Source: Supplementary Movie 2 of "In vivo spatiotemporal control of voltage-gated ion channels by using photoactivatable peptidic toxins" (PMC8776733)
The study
The authors attach a light-removable chemical group (Nvoc) to a key lysine of venom peptides that act on voltage-gated ion channels, and test the peptides with and without 365 nm light in cell lines, mouse brain slices, mice and zebrafish larvae.

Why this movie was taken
It belongs to the zebrafish test. Wild-type (AB strain) larvae, 120 h after fertilisation, were anaesthetised with MS222 and injected in the pericardium with 1 nL of 50 µM AaHII-R62K-Nvoc, a caged version of a toxin that activates voltage-gated sodium channels. This recording is from before any 365 nm illumination; a separate movie was taken after it. A single larva is seen in a round, brightly lit field, in greyscale, with no fluorescent marker. It was recorded in a DanioVision chamber with the Ethovision tracking system. Tracking before light lasted 10 min in total; how much of that this clip covers, its playback speed and the scale are not given. Many frames in the file are repeats.

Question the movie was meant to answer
How does a larva carrying the caged toxin behave before exposure to 365 nm light, in terms of posture, position and swimming?

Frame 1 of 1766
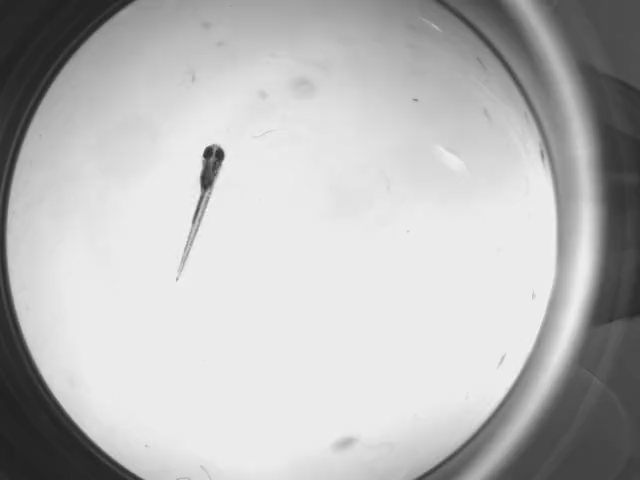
A five-day-old zebrafish larva swims in short bouts: hindbrain and spinal circuits fire motor neurons alternately on the two sides, and the axial muscles bend the tail left and right between pauses. Each spike in those neurons and muscle fibres depends on voltage-gated sodium channels that open briefly and then inactivate. In other work, scorpion alpha-toxins such as AaHII slow that inactivation, so excitable cells stay depolarised longer and fire excessively, which can produce spasm or paralysis. Here the toxin has been injected into the pericardium, from where it could probably spread through the body. Its Nvoc cage should keep it weak until 365 nm light removes it, so this recording tests whether the caged form leaves behaviour intact.

At this moment the larva holds a straight posture in open water, well away from the wall. Its trunk and tail form one line without a bend or curl, which argues against sustained one-sided contraction. Both pigmented eyes show on either side of the head, so it is not lying flat on its side, though the darker strip along one flank may mean a slight roll. One frame cannot separate a normal pause between bouts from residual MS222 anaesthesia or toxin-induced immobility; movement will have to decide.

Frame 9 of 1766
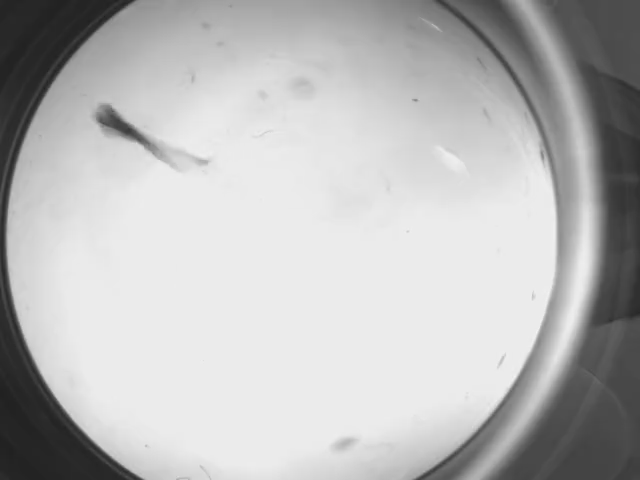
The larva breaks its pause with a turn and then swims forward, so its motor system can start a fast, coordinated movement. After holding still, it swings its heading by roughly 75 to 80 degrees and is carried nearly a body length toward the nearest wall. The tail blurs into a fork, as expected when it beats to and fro within one exposure (frame blending could add to this). Propulsion of this kind needs axial muscle on one side to relax as the other contracts, so sodium channels in motor neurons and muscle must be closing soon enough for alternating bursts. Sustained spasm would not allow that.

The stillness at the start was therefore a pause, not paralysis or deep MS222 anaesthesia. This fits a largely inactive caged toxin, though one bout cannot exclude mild effects. Whether it was a spontaneous turn or a startle is unclear, because the initial bend is not resolved and the timing is unknown.

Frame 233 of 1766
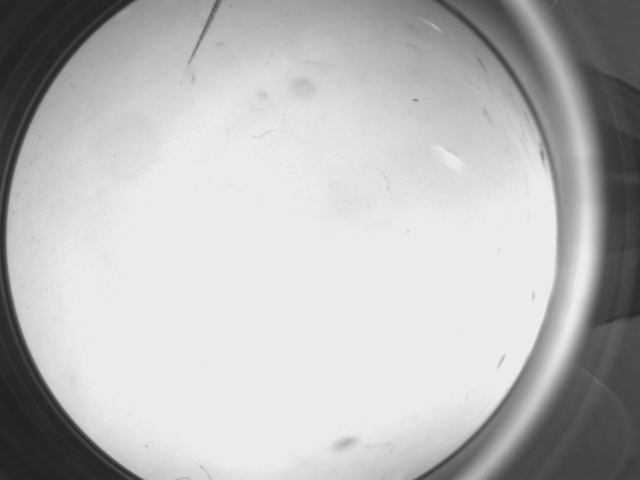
The larva follows the arena's edge in separate bouts, so its locomotor circuits can start and stop swimming repeatedly. It reaches the nearest wall head first, makes a few brief tail strokes there, then turns by about 55 degrees with one wide tail sweep. A run of forked tail beats follows while its head stays against the rim, then another burst turns it further. It holds almost still for a stretch and finally beats its way along the rim until only its tail remains in view. Between bursts trunk and tail return to straight, so axial muscle on both sides relaxes after alternating activity.

During the still stretch the tail tip flicks once to one side and is straight again within about three frames. This could be a single weak stroke or a small twitch from leaking toxin, but it is brief and is not followed by the held bend or repeated twitching expected from prolonged sodium current.

Healthy larvae in other studies also stay near walls (thigmotaxis), so this position alone does not indicate toxicity. The larva meets the wall at an angle, however, so it may partly be pushing and redirecting itself, perhaps using touch. With the head now out of view, its balance cannot be judged.

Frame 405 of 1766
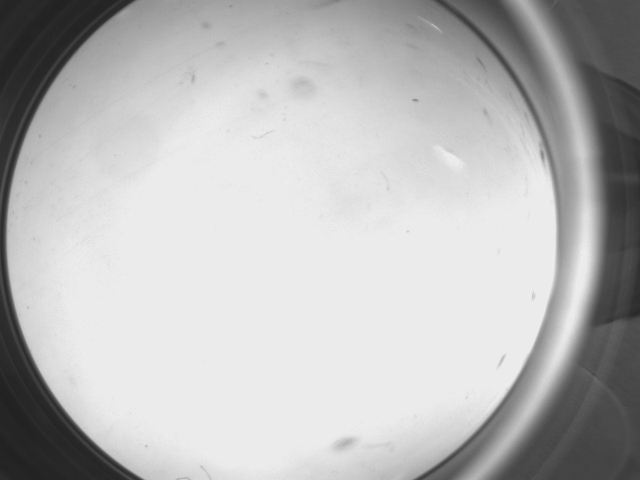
The larva keeps swimming along the wall in short bursts and then rests, so its motor drive again switches on and off cleanly. With its head beyond the view, it shifts along the rim while the tail blurs into a broad sweep with a curved tip, then into forks spanning both sides. The tail sharpens to a straight line once between bursts, beats again, and then stays straight and almost still for about 100 frames. The larva then moves away abruptly, leaving at most a faint smear, perhaps the tail tip, at the edge of view.

The sweep to both sides fits spinal circuits driving left and right axial muscle in alternation, and the straight pause shows that this drive stops and the muscle relaxes. Toxin-prolonged sodium current would more likely outlast the bout as spasm or a held bend. The larva points toward the wall while beating, so it is probably pushing against it. Beat frequency cannot be read from blur, so subtle effects of the caged toxin remain possible.

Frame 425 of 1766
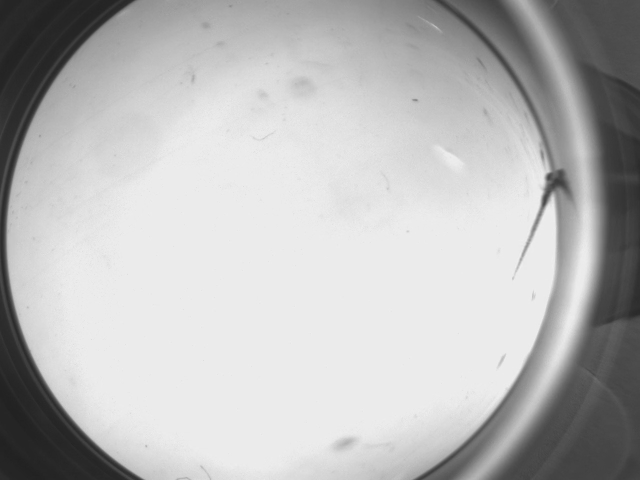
The larva produces its most vigorous bout so far, leaving the rim, crossing open water and stopping at another stretch of wall. It re-enters view already in open water with its trunk blurred into an S and its tail forked, as expected if a bending wave travels tailward while left and right axial muscle alternate, though blended exposures may exaggerate the shape. It covers about one and a half body lengths in view before reaching the wall, swings its heading by roughly a right angle there, then slides about two-thirds of a body length along it in shrinking steps as the tail sweep narrows. It ends straight and nearly still, head against the wall; the second arm beside the head is probably its reflection, not a bent body.

This graded stop suggests that motor drive fades and the larva coasts, with muscle relaxing promptly. Toxin-prolonged sodium current would more likely leave a held bend or spasm. Whether the larva steered or was deflected by contact is unresolved, but its crossing shows that it is not confined to the rim.

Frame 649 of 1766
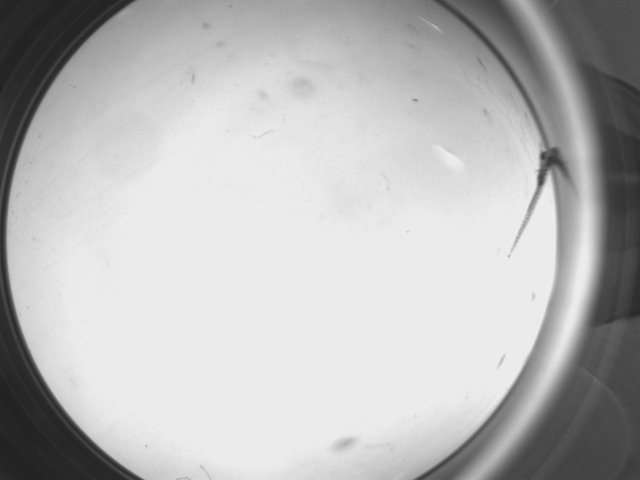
The larva settles into a long rest against the wall, with its swimming circuits falling silent after one or two last weak strokes. It slips forward along the rim by about a seventh of a body length, mostly early on. During that slip the rear of the tail blurs once and is straight again within about three frames, and a second, smaller tail shift follows, so weak tail strokes probably drive part of the advance. After that the tail stays straight and the larva barely creeps, probably by drift or pectoral fin strokes too small to resolve. No held bend appears and the isolated movements do not repeat, so this pause gives little sign of the repetitive firing expected from prolonged sodium current.

The trunk and tail turn broader, paler and speckled early in the pause, then darken and narrow somewhat by the end. The larva has probably rolled partly, exposing its flank and pigment. Leaning on the wall could cause this, but residual MS222 or slight toxin activity disturbing balance remains possible. Repeated frames leave the length of the rest unknown.

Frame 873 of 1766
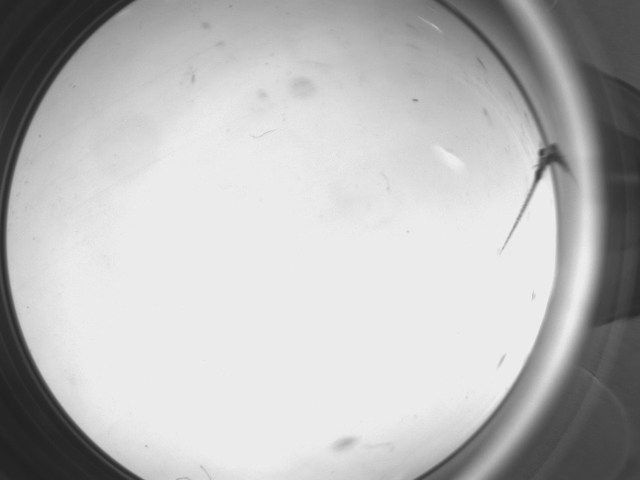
The larva stays at rest against the wall and rolls back toward upright, so it regains balance without a swimming bout. Its broad, speckled trunk and tail narrow to a thin dark line, mostly early in the interval, as expected when the flank turns out of view and the larva is seen from its back. The two eyes also separate more clearly by the end. The gradual return, with no tail sweep, suggests posture control. In other work, a rolled larva rights itself without swimming through a slight bend near the swim bladder, driven from a hindbrain vestibular nucleus through midbrain neurons to trunk muscle, with pectoral fins helping only partly [PMC10006170]. No such bend can be made out here, so passive settling against the wall could do the same.

This recovery weakens the earlier concern that MS222 or leaking toxin activity had lastingly disturbed balance. The body also pivots by only a few degrees about the head, staying straight, which fits drift or weak fin movement. No spasm or held bend appears, but the long quiet rest says little about whether swimming itself is normal.

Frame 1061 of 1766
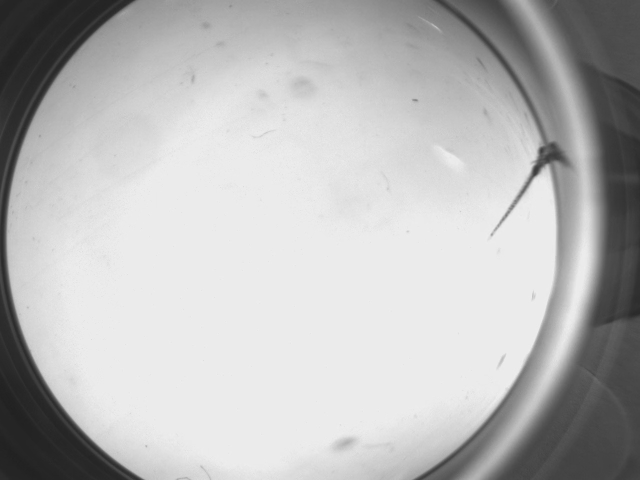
The larva stays at rest with its head against the wall, its swimming circuits still apparently silent, while its body slowly swings around the head. The tail turns by about 10 degrees in small steps, mostly after the first part of the interval, and stays straight with no sweep or fork. A turn driven by axial muscle would bend the trunk and be over quickly, so this pivot is more likely drift, or weak pectoral fin strokes too small to resolve.

Toward the end the tail again looks slightly broader and more speckled, and the eyes separate less clearly, so the larva is probably rolling a little once more. Its visible length also shortens by about a twentieth, perhaps because it tilts. The upright recovery noted earlier was therefore not fully stable. Leaning on the wall could explain this, but mild residual MS222 or toxin leak remains possible. No spasm or held bend appears, so there is still no sign of strongly prolonged sodium current.

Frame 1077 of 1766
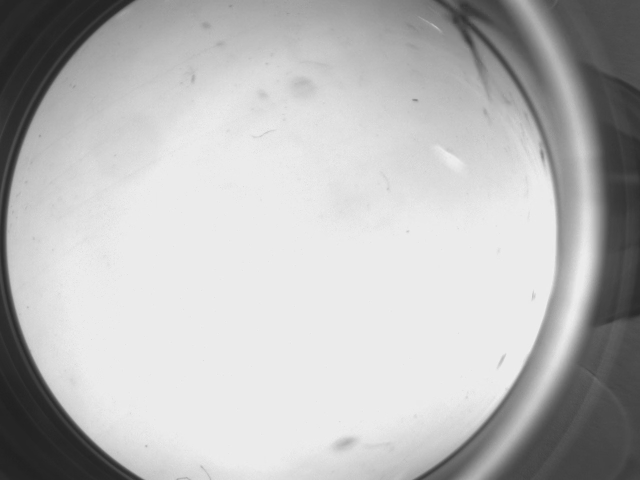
The larva ends its long rest abruptly, so its swimming circuits were quiet but ready to fire. After staying straight at first, it bends its tail sharply toward the open-water side and turns its head the same way. This is expected if axial muscle on that side contracts first to set the turn. The heading swings by about 55 degrees, from facing into the wall to running along it, and the larva then travels a little over one body length along the rim.

The tail sweep is broadest at the start, then narrows to a slim fork as the trunk straightens, so the opening bend relaxes while propulsion continues. This suggests a turn followed by weaker alternating strokes and some glide, with no sign of toxin-like spasm. The trigger is unknown: it could be spontaneous or wall contact. This restart makes lasting anaesthesia or paralysis an unlikely cause of the rest, but blur prevents judging whether the slight roll persists.

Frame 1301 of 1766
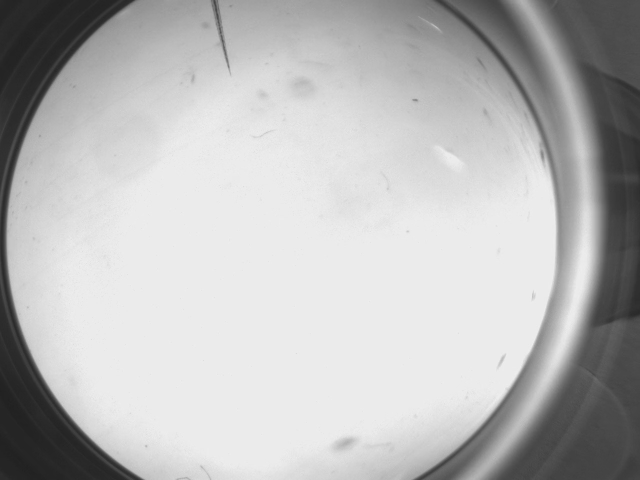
The larva keeps travelling along the wall and then largely rests, so the bout after its long pause carried it on to another site. It leaves view, stays out of sight for a little over half the interval, and its tail then reappears some way further round, with the head hidden and pointing toward the wall. How many bouts this took cannot be told.

The tail returns as a blurred fork, still beating, then becomes sharp but gently curved and soon straightens. This curve is probably the last muscle bend of the bout relaxing; toxin-prolonged sodium current would more likely hold it. The tail then swings by roughly 15 degrees, moving most at its tip. Part of this is slow creep, but at least three times the rear tail blurs into a narrow fork and is sharp again about three frames later, each time nudging the body round. The swimming circuits are therefore not silent here: they give isolated weak strokes, probably small reorienting movements against the wall, though brief twitches cannot be excluded. The tail now looks narrow and dark, which hints that the larva is fairly upright, but its balance cannot be confirmed without the eyes in view.

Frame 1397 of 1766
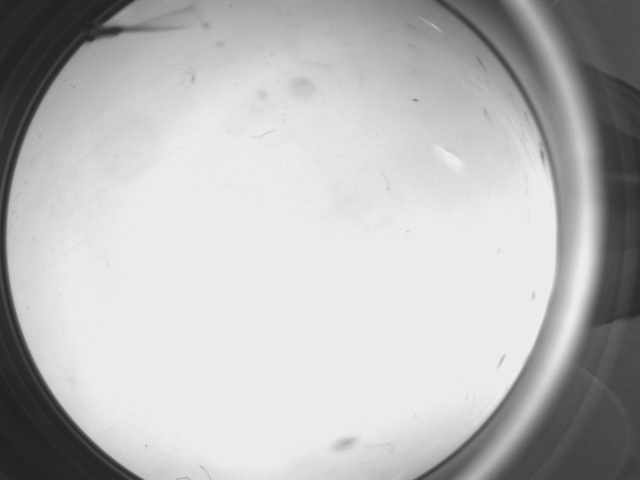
The larva goes from near-rest to repeated turning and then swims, so its circuits can start turns in either direction. A brief pair of forked strokes comes first and changes its heading little. The tail then sweeps and points about 45 degrees to one side, turns further with another stroke, swings back in a second set of beats, and after one more wide bend turns about 75 degrees to the other side. The turning bends themselves are caught: the tail blurs into a fork or a wide arc at each turn, curling strongly before it straightens. Axial muscle leads first on one side and then on the other, although the head is out of view.

The larva then returns to view more than a body length along the rim, head against the wall, with a forked tail that fits renewed beating as it pushes there (blended exposures may add to the fork). The tail is sharp and straight within a few frames of each turn, so muscle on both sides still relaxes. This again argues against the spasm or one-sided contraction expected of active toxin. The dark, blurred head does not let roll be judged.

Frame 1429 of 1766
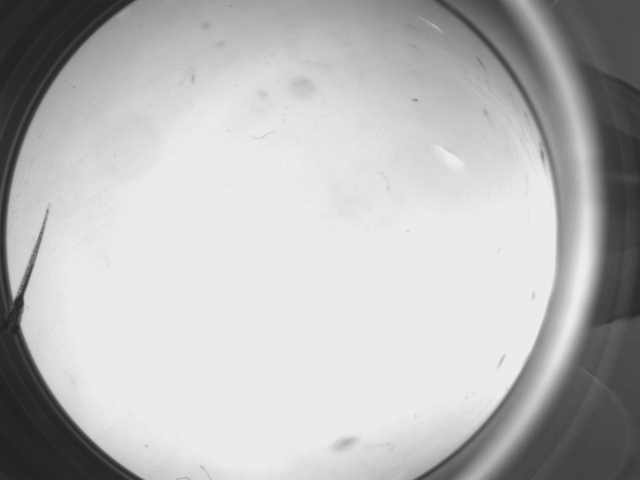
The larva completes a sustained wall-following swim, with its motor circuits still driving the tail as it is redirected along the rim. It covers a little over two body lengths, fast at first and then in shrinking steps. Its heading turns by about 70 to 75 degrees but stays angled into the wall, so the curved rim probably deflects it as it pushes, although steering strokes could contribute.

The tail blurs into forks and curved tips during the fast phase, sharpens as the larva slows, then forks and curves again for several frames while the larva edges on, before becoming sharp with at most a gentle curve. Axial muscle on the two sides is probably alternating in two bursts, the second moving the body little because the head is against the wall. That late burst could resemble twitching, but it comes with forward movement and ends promptly without a held bend, so it is weak evidence for excess firing from leaking toxin. The speckled tail shows pigment, but the head is too obscured by the rim to judge roll.

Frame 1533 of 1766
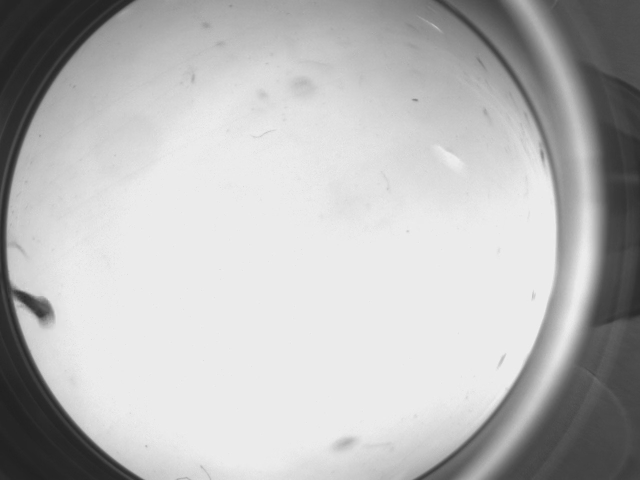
The larva rests again, then breaks off with an abrupt turn away from the wall, so its turning circuits can still be recruited after another quiet spell. For most of the interval its head stays at the rim while the straight tail pivots by about 10 degrees in small steps, which mostly fits drift or unseen pectoral fin strokes. Late in the rest the rear tail blurs once and is sharp again within about three frames, shifting the body by a few degrees, so one weak stroke interrupts the quiet. The gentle curve left from the last swim is soon gone, which weakens the idea that the late strokes were toxin-like spasm. The tail looks slightly broader and more speckled, perhaps from a small roll.

At the end the blurred head points into open water, about 60 degrees from its resting heading. A faint curved piece near the wall is probably the tail tip. If so, head and tail are both bent toward the open side, as expected when axial muscle there contracts first. Whether this bend relaxes is not yet shown, and whether the turn was spontaneous or touch-evoked is unclear.

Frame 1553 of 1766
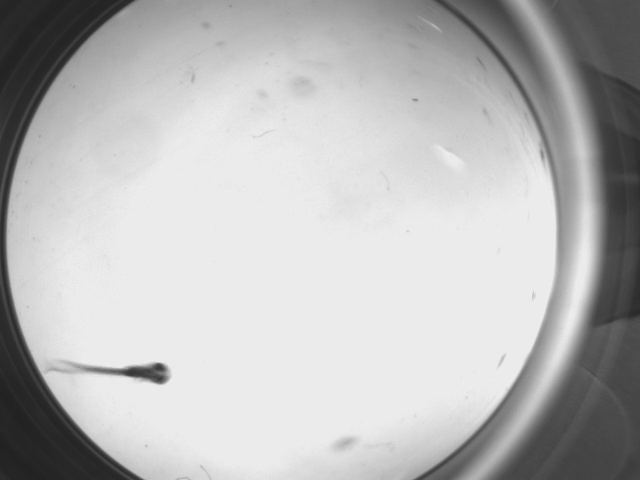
The larva completes its turn from the wall, rests briefly in a straight posture, and then starts a second bout, so its circuits can stop and restart cleanly. The tail curve left open earlier straightens as the larva moves a little over half a body length and halts with only its tail tip near the rim. Muscle that bent the body has therefore relaxed; toxin-prolonged sodium current would more likely have held the bend or kept it twitching.

During the pause both eyes are separately visible, so the larva is roughly upright, although the speckled strip along the tail fits a slight roll. A small projection beside the trunk is probably a pectoral fin.

The second bout swings the heading by about 35 degrees toward open water and carries the head about half a body length. The tail blurs first into a wide fork, then into a narrower, wavy one, as expected when an initial turning stroke gives way to alternating beats. The tail is still blurred, so how this bout ends is not yet shown.

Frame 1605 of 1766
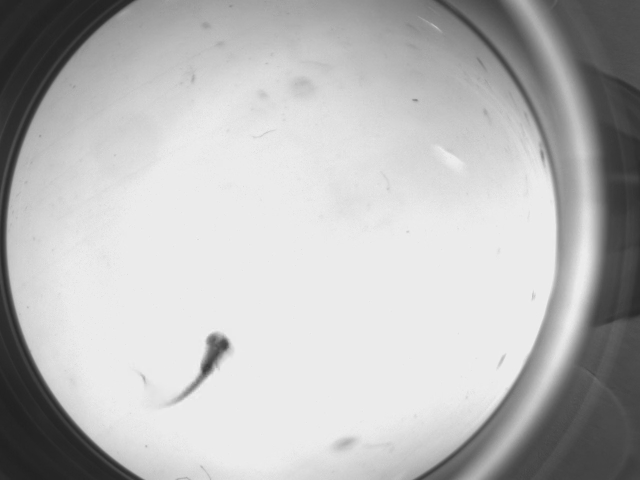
The larva ends its second bout cleanly, rests in open water with two weak strokes, and then begins another sharp turn. The tail blur gives way to a sharp, straight trunk and tail, so the alternating drive has stopped and muscle on both sides has relaxed. The larva then moves forward by about a sixth of a body length and turns by nearly 10 degrees. Part of this is glide, but twice the rear tail blurs or curls while the trunk stays straight, and the body steps forward each time, so weak rear-tail strokes drive the rest of it. A pectoral fin stays visible and may help. Both eyes show clearly, so the larva stays roughly upright without leaning on the wall, which weakens concern about lasting balance loss; the speckled tail and single visible fin still fit a slight roll.

The heading then swings by about 50 to 60 degrees with little travel, while the tail curls toward the same side, as expected when axial muscle there contracts first. The larva is clear of the wall, so contact probably did not trigger this turn; it may be spontaneous. The bend is still in progress, so whether it relaxes is not yet shown.

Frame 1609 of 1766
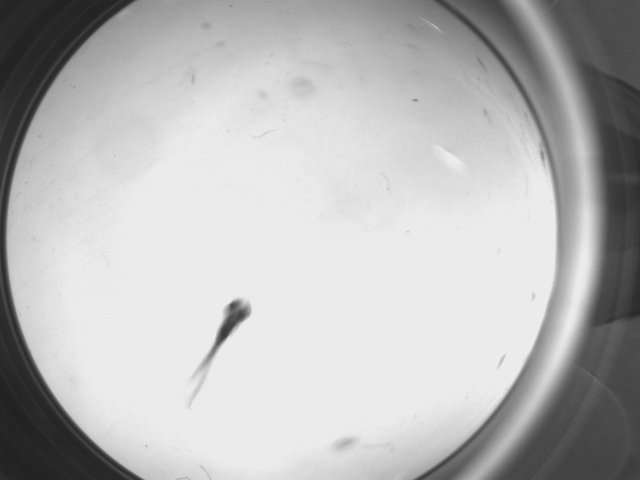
The larva converts its turn into forward swimming, so the one-sided contraction that set the new heading has given way to tail beating. The tail, curled strongly toward one side before, now trails behind a nearly straight trunk and blurs into a narrow fork. The head advances about a third of a body length into open water, while the heading changes by only about 10 degrees, slightly back against the turn. A return stroke by muscle on the opposite side would produce this.

This settles the point left open: the turning bend relaxes promptly. Toxin-prolonged sodium current would be expected to make motor neurons and muscle fibres fire longer and hold the curl, so the release again fits a largely inactive caged toxin. The fork probably records successive tail positions, perhaps through blended exposures, so beat frequency and the bout's end remain unresolved. The blurred head does not let roll be judged.

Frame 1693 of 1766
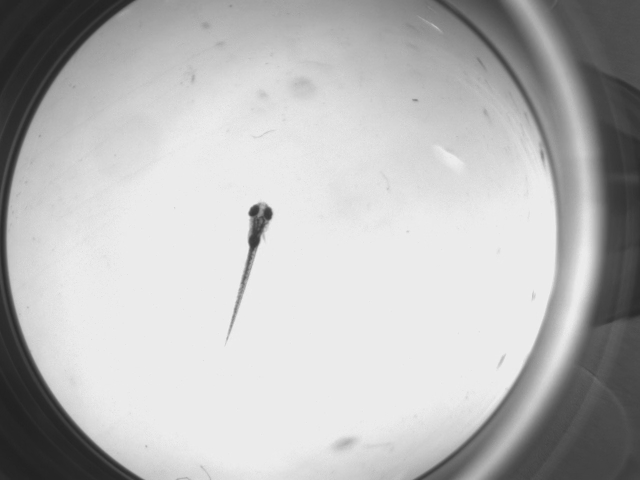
The larva ends its turn-and-swim bout cleanly, then edges forward on a series of much weaker tail strokes, so its motor circuits can grade their output as well as switch it on and off. The fork resolves into a sharp, straight tail about a fifth of a body length further on. The larva then advances about another half body length in small steps. At nearly every step the tail curls or blurs into a fork, mainly in its rear third or so, while the trunk stays almost straight; it is sharp again within a few frames. In other work, slow swims confine contraction mostly to the trunk behind the swim bladder and keep the head stable [PMC8921517], which fits weaker motor drive than turns use. Toxin-like twitching is unlikely, because the movements carry the larva steadily forward.

The last and largest step, about a fifth of a body length, comes with two forked strokes in quick succession, and the heading shifts by several degrees. Both eyes stay clearly visible away from the wall, further weakening the concern about lasting balance loss.

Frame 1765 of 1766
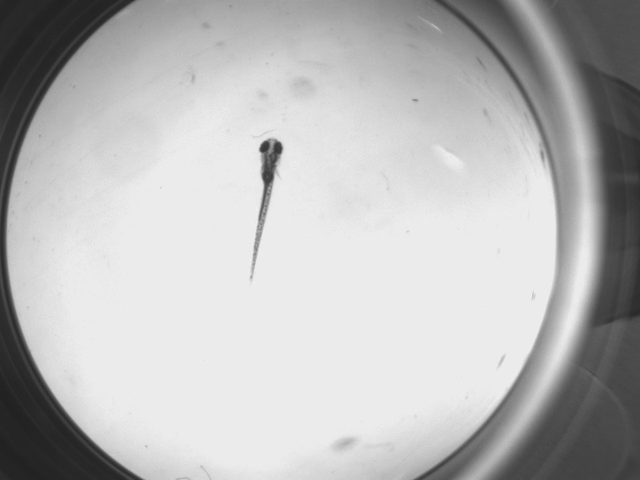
The larva ends the recording swimming slowly forward through open water, with its motor circuits giving weak, repeated output. After almost no movement at first, it advances in five small steps totalling a little over two-fifths of a body length, roughly along its own axis, and its heading shifts by only about 6 degrees. Each step comes with a brief blur or fork of the rear tail while the trunk stays nearly straight, and the tail is sharp between them, apart from a slight curve at the tip that soon straightens. This is slow swimming on rear-tail strokes rather than drift. The visible pectoral fin may contribute, but its beats are not resolved.

Both eyes stay distinct, so posture is near upright, although the speckled flank still fits a slight roll. Across the clip, the larva turned, swam, rested and restarted without sustained spasm or paralysis, as expected if the Nvoc cage keeps the toxin largely inactive. Without an uninjected larva or the post-light recording here, mild toxin effects and the cage's role remain untested.

